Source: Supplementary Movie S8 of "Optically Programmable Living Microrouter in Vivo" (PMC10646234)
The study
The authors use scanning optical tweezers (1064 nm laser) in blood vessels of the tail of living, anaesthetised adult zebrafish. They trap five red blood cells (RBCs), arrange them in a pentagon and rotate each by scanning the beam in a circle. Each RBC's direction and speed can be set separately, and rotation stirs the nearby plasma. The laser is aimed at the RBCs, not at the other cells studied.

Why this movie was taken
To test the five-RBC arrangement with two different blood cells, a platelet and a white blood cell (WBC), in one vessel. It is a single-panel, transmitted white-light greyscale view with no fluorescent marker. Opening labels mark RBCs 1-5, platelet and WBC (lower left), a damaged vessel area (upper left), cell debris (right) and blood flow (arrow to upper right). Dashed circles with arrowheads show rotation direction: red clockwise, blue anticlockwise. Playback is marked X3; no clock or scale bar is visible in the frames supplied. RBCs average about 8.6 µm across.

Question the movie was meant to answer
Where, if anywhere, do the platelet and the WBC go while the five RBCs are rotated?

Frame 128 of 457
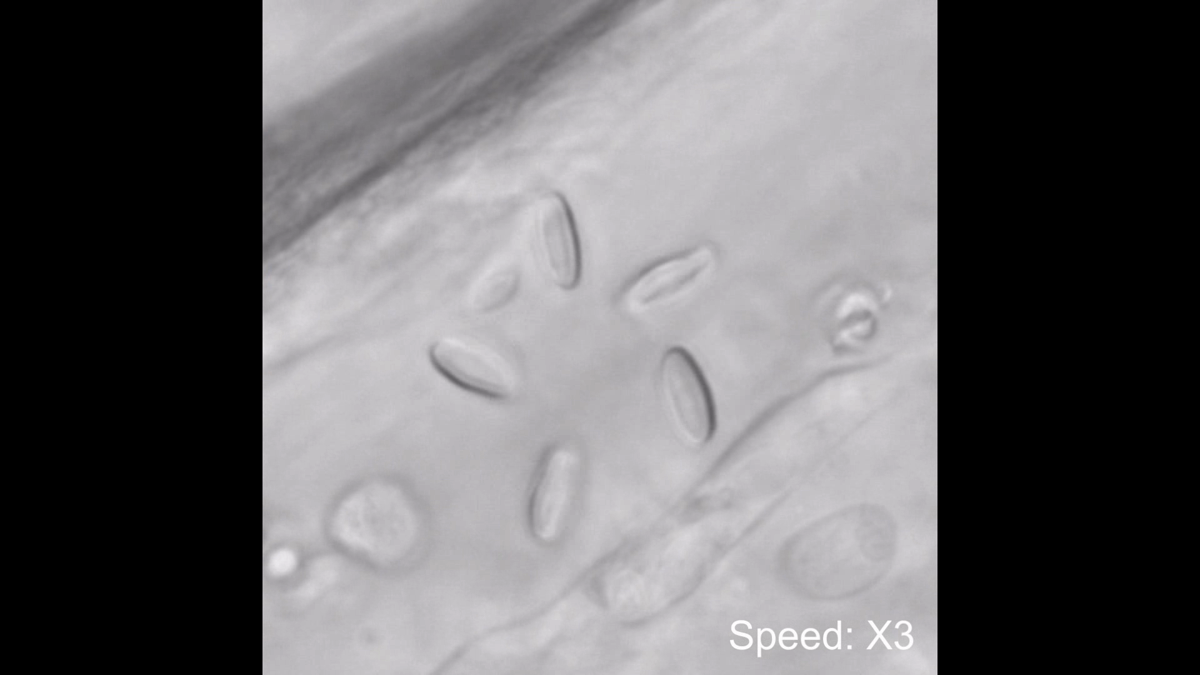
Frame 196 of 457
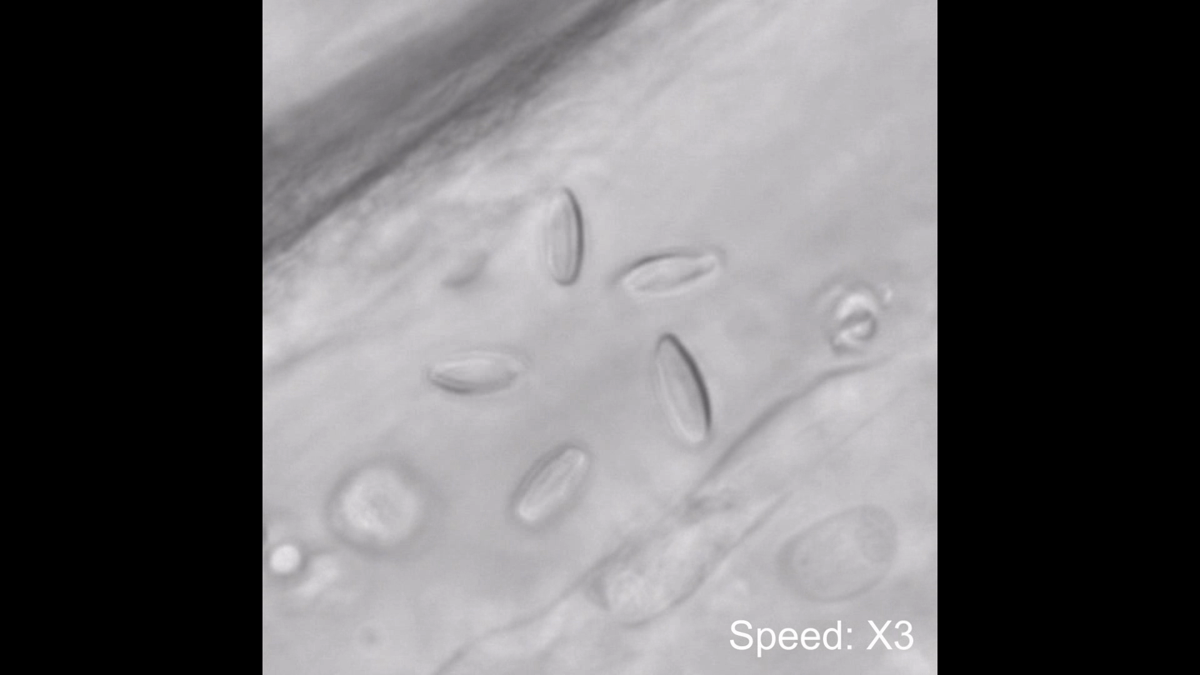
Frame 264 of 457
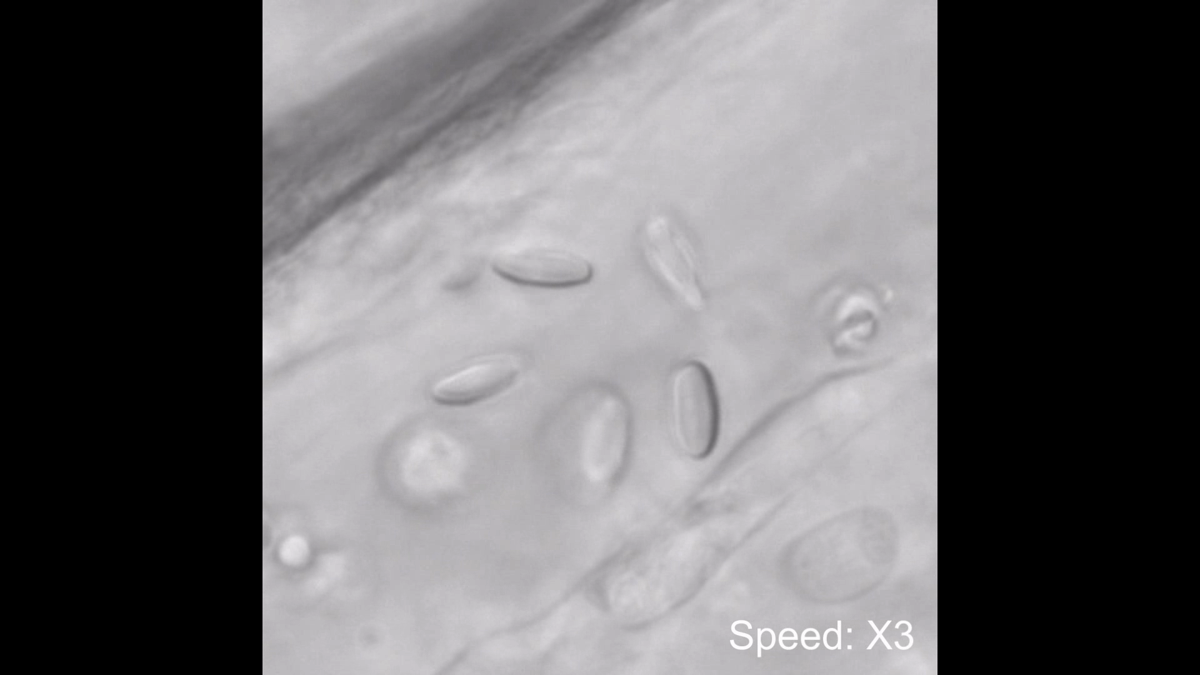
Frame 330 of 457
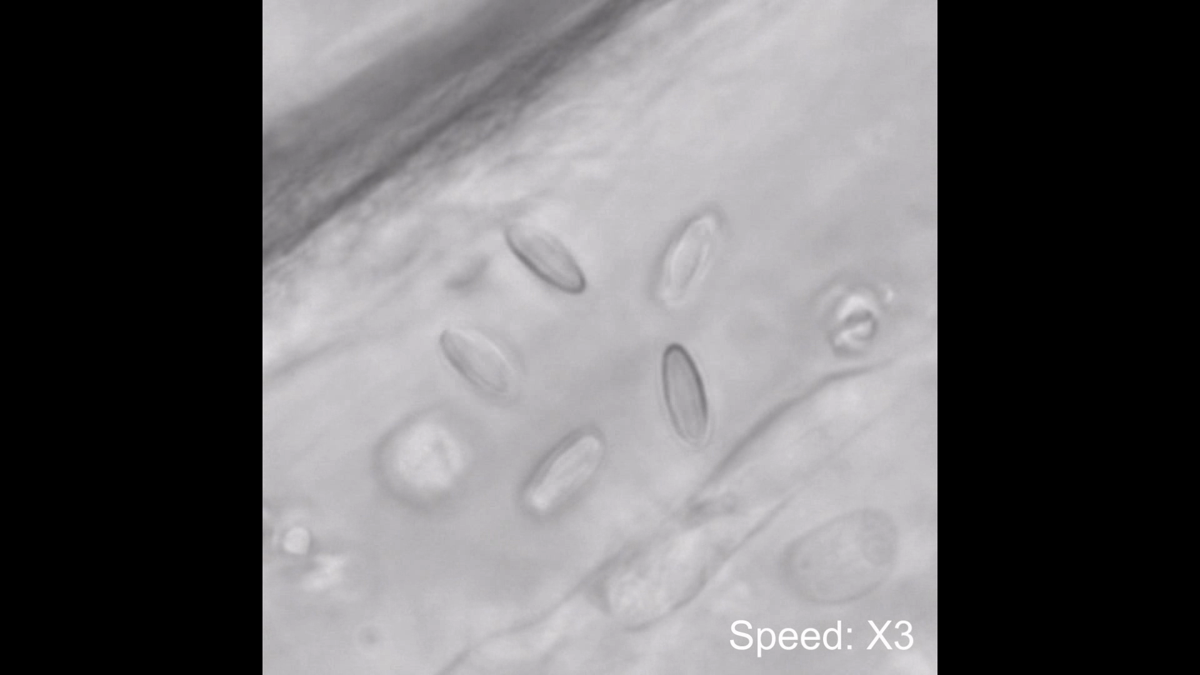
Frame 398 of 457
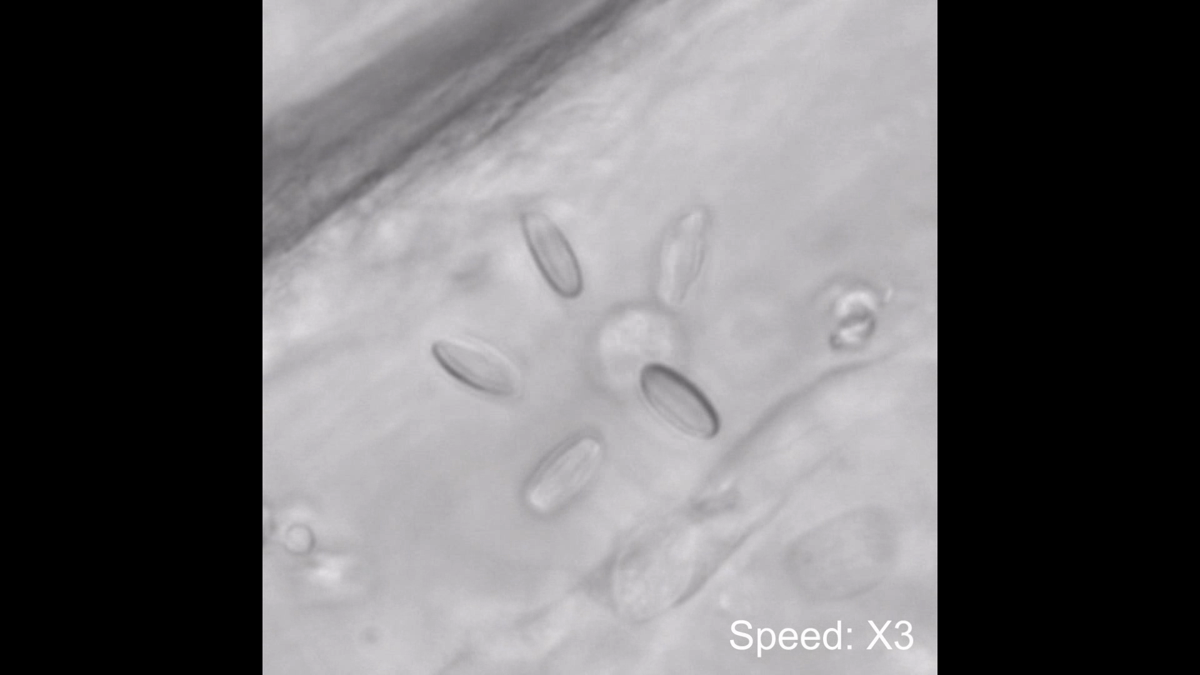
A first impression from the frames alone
The WBC's first advance and its retreat follow RBC 3's own shift inward and back out, suggesting towing or piston-like displacement. Seen: in the sampled frames RBC 3 shifts toward the pentagon interior between about frames 235 and 264, beyond its usual orbit, while the WBC advances. RBC 3 then returns outward between about 270 and 293, while the WBC falls back by a similar order of distance. The gearing stays the same. Known: at low Reynolds number a translating body drags nearby fluid with it, in addition to any flow from its rotation. Inference: part of the WBC's motion may come from the trap position being moved, not from the rotation pattern. This would explain a reversal that RBC 3's slow turning alone does not. The second approach, about 310 to 326, has no comparably large RBC 3 excursion, so this cannot be the whole mechanism.

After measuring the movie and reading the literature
White cell retreats before stirring cell moves back
In the one event seen, a white blood cell drawn towards five laser-spun red cells slipped back about 5-6 micrometres starting slightly before its nearest red cell moved outward, so that red cell's move is unlikely to have caused the retreat, whose real cause this movie cannot show.

One white blood cell, in one event, approaches the ring, falls back, waits and approaches again; its neighbour RBC 3 shifts inward and returns. Both movements are real. That RBC 3 towed or pushed the cell is not supported. What did cause the retreat was not testable here: there is no trap log, free tracer, visible tether or fixed-RBC 3 control.

The WBC leaves rest at about frame 247, moves up and right by about 75 px by 261-264, holds to 267, then slides left about 69 px to a site where it stays from 285 to 310. RBC 3 shifts inward by 47 px and is back by about 282-284. Drift is under 1 px and there is no splice.

On the retreat the WBC starts at 268, while RBC 3 is still about 50 px inward at 270-272 and only clearly returns by 280-284; the half-fall points are 273 and 278. This meets the first reader's refutation condition, by only about 5-6 frames, in one event, with hand-seeded fits. On the advance the order is unresolved, and cross-correlation (0.74 near zero lag) does not separate the two. Other points against towing: the WBC moves farther than its supposed tow 190 px away, does not retrace its path, and advances a second time without an RBC 3 excursion.

Two ordinary events were missed. RBCs 1 and 5 reverse and the new rotor pattern, that of Fig 5c3, settles at about 240-244, just before the WBC starts. RBC 3 also tilted out of focus and its turning slowed from 22 to about 1-6 degrees per frame during 250-292, which looks like partial loss of trapping.

Why the cell retreats stays open. A rotor stall is poorly timed, and a crude model still pushes the cell inward. The cell is confined at its rest sites while rotors spin and relaxes roughly exponentially, which suggests anchoring, possibly a tether like those reviewed in PMC8230032. Against that, its second rest site differs from its first and no tether is seen. Residual flow and stray laser holding remain possible; a nearby bead moves similarly but looks attached.

The paper describes only successful routing, and Fig 5c3's trace appears to begin after the first attempt. Figs S10-S11 show other WBCs without a described retreat. Movies S5-S7, seen as thumbnails, show no WBC, so repetition is not testable. The result is a corrected explanation of modest interest.

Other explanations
1) RBC 3 towing/piston as main cause (about 10%). For: similar time course, smoothed velocity correlation 0.74 near zero lag; order on the advance unresolved. Against: the WBC leads the retreat by about 5-6 frames; its 75 px advance exceeds RBC 3's 47 px shift although a 50-px sphere at 190 px carries fluid at only 20-39% of its speed (unbounded estimate); path not retraced; second advance occurs without it. A minor contribution is not excluded.
2) RBC 3 rotor fault alone (about 15%). For: turning drops 4- to 25-fold in this interval. Against: about 17 frames between stall and retreat although Stokes flow responds at once; the model with RBC 3 at 10% still pushes the WBC right (no walls, weak).
3) Ambient residual or pulsatile flow (about 22%). For: a nearby bright bead moves alike, about 4 frames earlier (correlation 0.95), advancing 7 px and returning about 2 px. Against: the bead looks fixed to debris and may be pushed by the WBC; no free tracer.
4) Stray or reassigned laser holding the WBC (about 12%). For: confinement and smooth relaxation, RBC 3 seems to lose trapping at the same time. Against: the text says only the RBCs were irradiated.
5) Active WBC motility (about 3%): much too fast.
6) Drift, splice or reversed playback (about 3%): drift <1 px, no splice, RBC 2 anticlockwise throughout.

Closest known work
Nearest: PMC7375249 (opened, passages). Same group of methods: optically rotated zebrafish RBCs drive blood flow, which falls when rotation stops; trapped RBCs can escape or oscillate at low power. Differs: whole-branch flow, no WBC.
PMC10646234 (source, opened): same gearing and routing; retreat not described.
PMC6418258 (opened, passages): optically driven rotors move a target with static or moving centres, speed about 1/d^2. Differs: in vitro, closed loop, no adhesion.
PMC8230032 (opened, passages; review): neutrophil tethers up to about 20 um, viscoelastic, able to retract. Differs: endothelial rolling, not rotor flow.
PMC4802177 (found, not opened): trapping in zebrafish and probing adhesion.
Left as new: only the description of one failed first import with an RBC rotor fault, absent from the plotted trace; not a mechanism.

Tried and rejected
First drift registration locked x onto the black bar; repeated inside the image. Greedy ellipse-filter tracking jumped between cells and blob merging missed RBC 3 in key frames; discarded for hand-seeded fits checked by overlay. Wide-start refits kept the retreat order but failed at contact frames and removed my earlier claim that the WBC clearly leads the advance. A check gave no output. Cross-correlation did not resolve lag. The rotlet model gives the advance direction but no retreat. The bead was rejected as a clean tracer.

